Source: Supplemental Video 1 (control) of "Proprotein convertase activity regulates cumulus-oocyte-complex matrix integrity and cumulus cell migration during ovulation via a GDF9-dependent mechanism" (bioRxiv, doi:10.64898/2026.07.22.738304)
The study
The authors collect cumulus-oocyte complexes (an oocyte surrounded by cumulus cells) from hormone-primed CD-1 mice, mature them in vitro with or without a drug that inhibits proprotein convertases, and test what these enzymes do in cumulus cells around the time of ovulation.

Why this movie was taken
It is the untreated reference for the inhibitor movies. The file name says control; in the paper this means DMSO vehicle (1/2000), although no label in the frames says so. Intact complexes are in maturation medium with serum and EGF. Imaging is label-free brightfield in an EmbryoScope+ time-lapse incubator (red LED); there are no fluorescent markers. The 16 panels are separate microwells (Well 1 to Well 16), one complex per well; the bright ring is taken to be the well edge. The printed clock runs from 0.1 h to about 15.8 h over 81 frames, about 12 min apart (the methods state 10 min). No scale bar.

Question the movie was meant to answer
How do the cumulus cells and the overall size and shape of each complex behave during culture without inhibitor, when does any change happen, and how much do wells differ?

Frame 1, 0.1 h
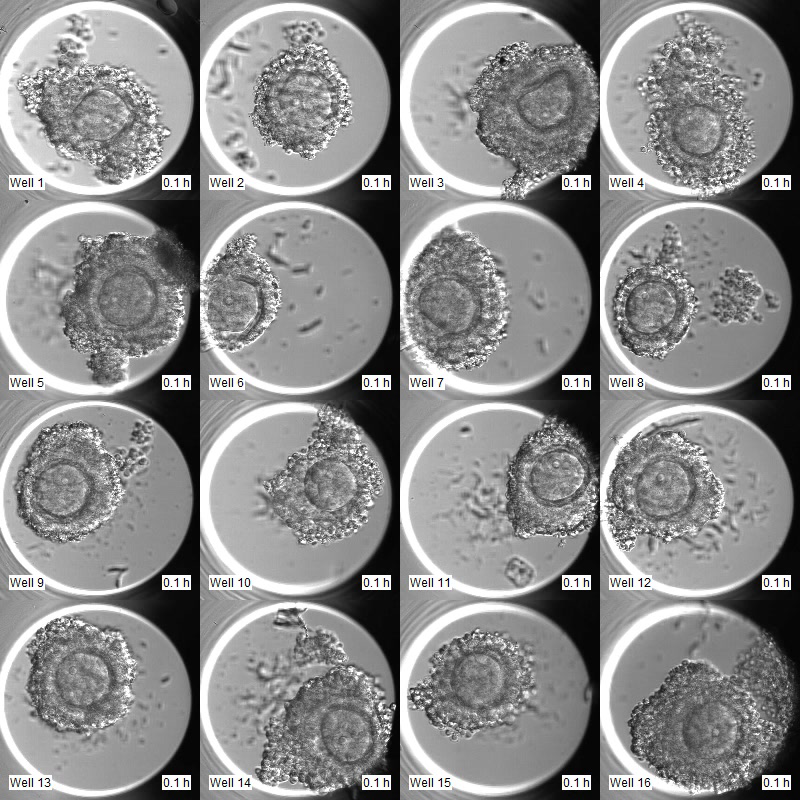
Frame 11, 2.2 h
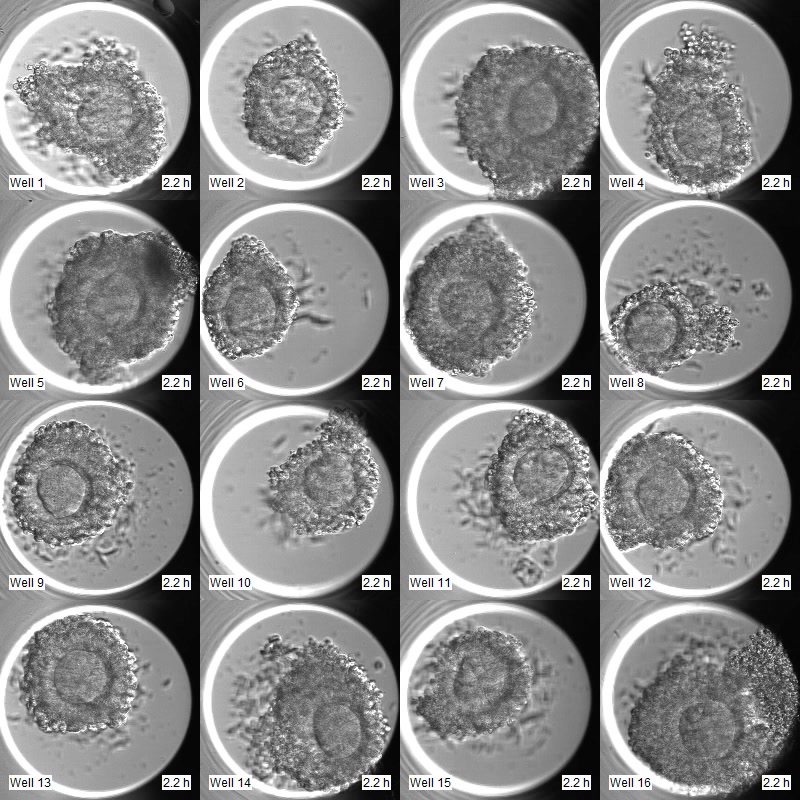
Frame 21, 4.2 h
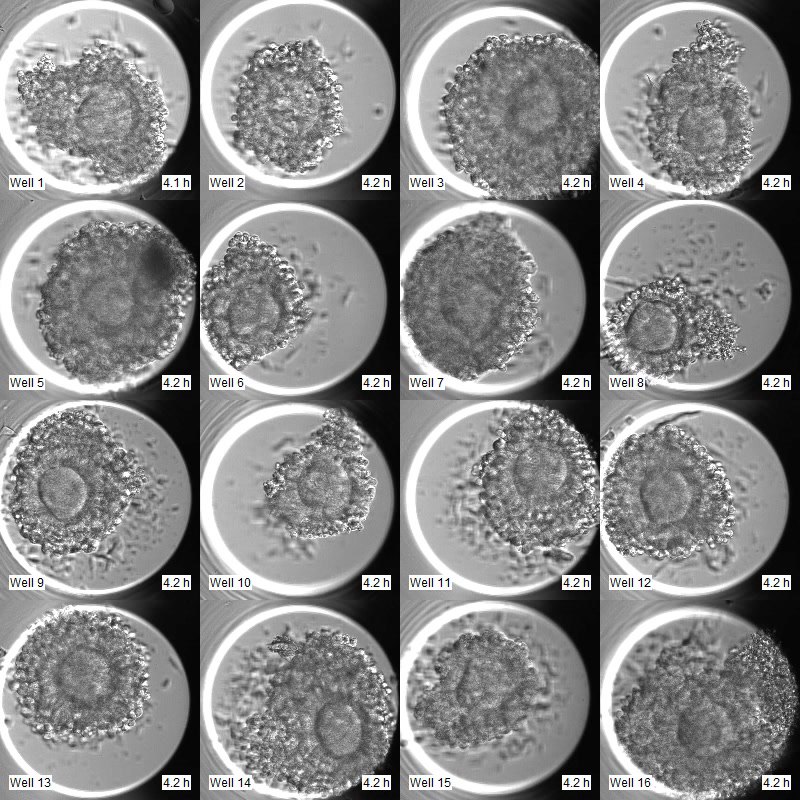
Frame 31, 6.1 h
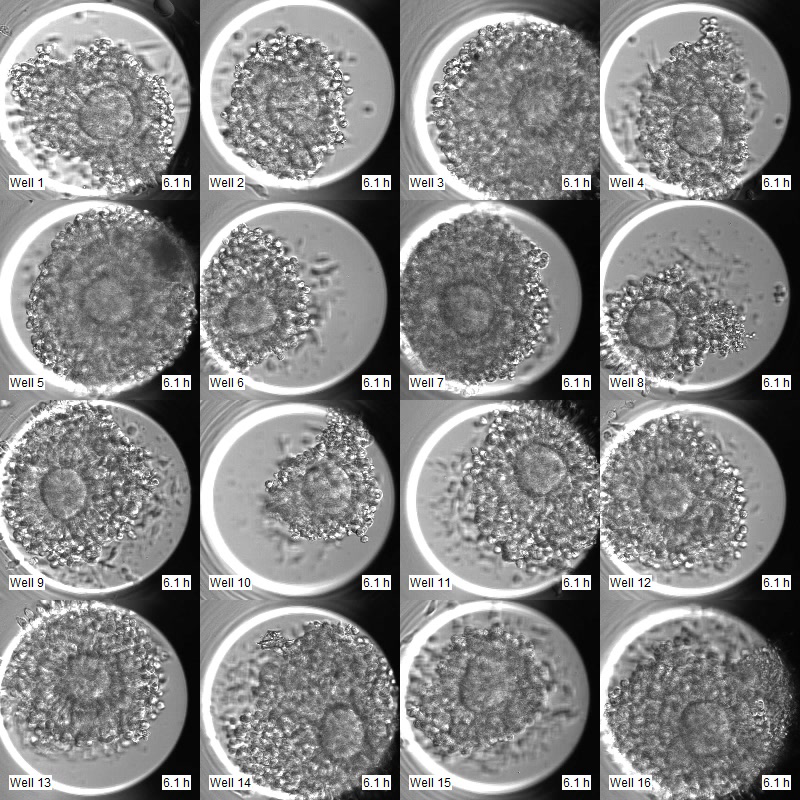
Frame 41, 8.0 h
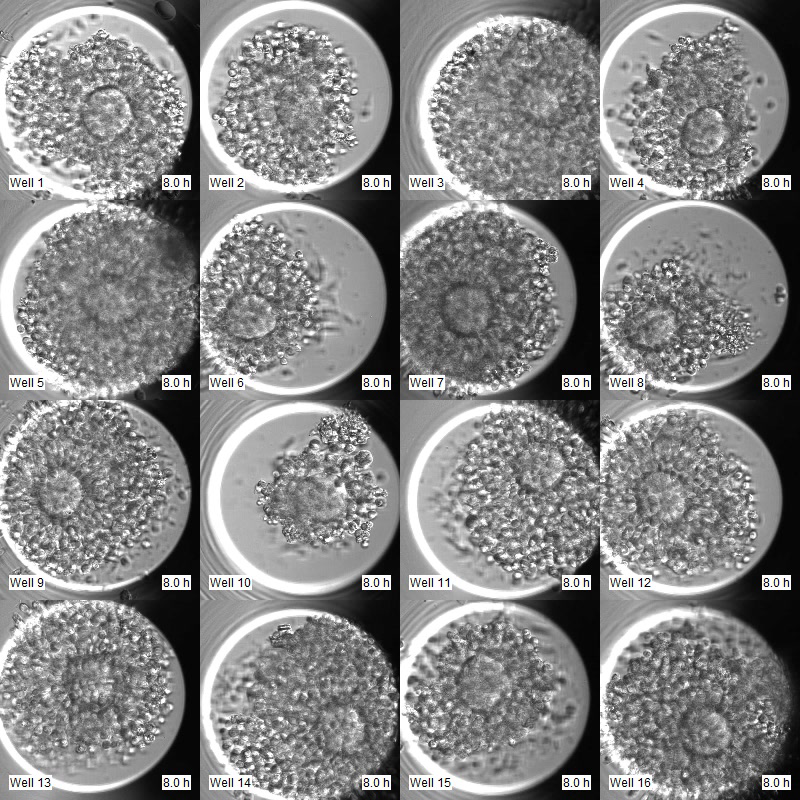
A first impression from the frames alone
Loose floor cells appear to gather at the complex before it expands. Seen: at 0.1 h elongated, out-of-focus bodies lie scattered over the open floor of Wells 6 and 7. By about 2–4 h the far floor is nearly clear and the remaining bodies cluster just outside the coat, especially in Well 6. Rim cells only begin to loosen at about 3 h, so this happens first. Inference: loose cumulus cells may crawl toward the complex or be pulled in by contact, perhaps responding to an attractant. The notes describe these bodies as crawling outward or independently, not as converging. Both complexes also shift into view during the first hour, so settling, a curved floor, fluid flow or sweeping by the moving coat could produce the same pattern.

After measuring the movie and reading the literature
Loose cells gather nearby; attraction not shown
More loose cells lie beside the egg complex after two hours in most wells, but the far floor does not empty overall, and the few cells seen moving inward could have been captured by chance, guided by the well shape or attracted.

The test that would decide attraction cannot be run here: in every usable track the complex lay toward the well centre, and there are no bead or empty-well controls. Attraction is therefore neither shown nor excluded.

Stray cells and clumps share the well with most of these mouse complexes. The first reader saw them scattered at 0.1 h in Wells 6 and 7 and gathered at the coat by 2-4 h. The gathering is real near the coat: on floor that the complex never touched, coverage near the coat rose in 25 of 29 measurable wells across control, PCI and FII movies. The other half of the claim, a clearing far floor, does not hold generally. Far coverage fell in 13 of 29 wells, and loss plus gain occurred together in 10, about what independence predicts.

Well 6 is one of those 10, with modest thinning (6.4 to 5.4 %). Of five bodies I followed there, three closed on the coat mainly by their own movement, one was reached by the advancing coat, and one stayed put. Two of the moving three first appear beside the right wall early on and a third later. One paused some 20 px out before closing further; another stepped back. Two rods met end to end. These individual paths do not look like a shared current, and the pace of the fastest, roughly 50 um/h if the well is 250 um wide, is compatible with crawling; that mechanism is inferred.

Well 7 differs. The complex spread quickly and covered half of the initial body area by frame 11, while coverage of untouched floor rose. Its convergence is thus largely loss from view beneath the complex.

The rise beside the coat without far loss suggests that new cells emerge from the coat, as the paper's Supplemental Figure 1 also suggests in a control that starts clean. The origin was not traced.

Evidence against my reading: two of the five wells with almost no sweeping still show the paired pattern, and a residual inward bias of +0.28 px/frame remains in f1-10 after correcting crop drift. A stricter gate gives +0.10 with an interval including zero, but the tracker is too attenuating to exclude weak attraction.

The paper reports outward displacement and late migration; I found nothing on early convergence. Aggregation of randomly migrating cells by collision is known in MDCK cells. What remains is a minor descriptive case and a caution about stray cells and crop drift in this assay.

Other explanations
Attraction by the complex (about 10 %). For: B, C, D; residual bias in f1-10; paired pattern in wells with little sweeping. Against: paired pattern no commoner than chance; C pauses and D steps back; E stays. The decisive test is missing: no usable track had the complex lying away from the well centre (n=0), and no bead or empty-well control exists.
Wall slope or centre-seeking (about 15 %, also compatible with B, C, D entering at the wall). For: B, C and D first appear near the right wall. Against: D's back-step.
Contact capture (a likely component). For: rods A and B join end to end; clumps in wells 8 and 9 meet the complex by 1.3 h. Not counted across wells.
Bulk flow (about 5 %). Against: C moves while E-type dots stay.
Focus or settling (about 5 %; not excluded for faint dots). One focal plane is shown of 11 acquired.

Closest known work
Nearest opened: PMC3422298 (passages). MDCK epithelial cells migrating as an unbiased persistent random walk aggregate through collisions and transient adhesion. Same: motile cells meeting and holding on, no attractant needed. Differs: no cumulus complex, no large target, no expansion. PMC10652338 (passages): the same EmbryoScope+ assay, 250 um wells, outward expansion only in what I read. PMC10239409 (passages): same assay; passages found do not treat floor cells. PMC11473928 (abstract opening only): migratory capacity of the complex. Left as new: only a description of early stray-cell traffic around intact complexes; six searches found no report, weak evidence of absence.

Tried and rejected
My earlier summary, that the complex mainly slides over the cells, failed for well 6. My earlier count of far-floor loss (1 of 6 control, 7 of 13 PCI, 0 of 5 FII) used f17-21, partly after rim loosening; the earlier window is now used. First segmentation filled the ring and was replaced; large, dark or later-failing wells were excluded, and a check tables are not used. Uncorrected tracking inflated inward bias because crops drift toward the complex's side in several wells. Injected drift of 0, 0.5, 1 and 2 px/frame returned 0.31, 0.51, 0.59 and 0.86: the tracker is strongly attenuating, so its small or zero values do not exclude a real bias near 1 px/frame. Centre-versus-complex separation failed (n=0).

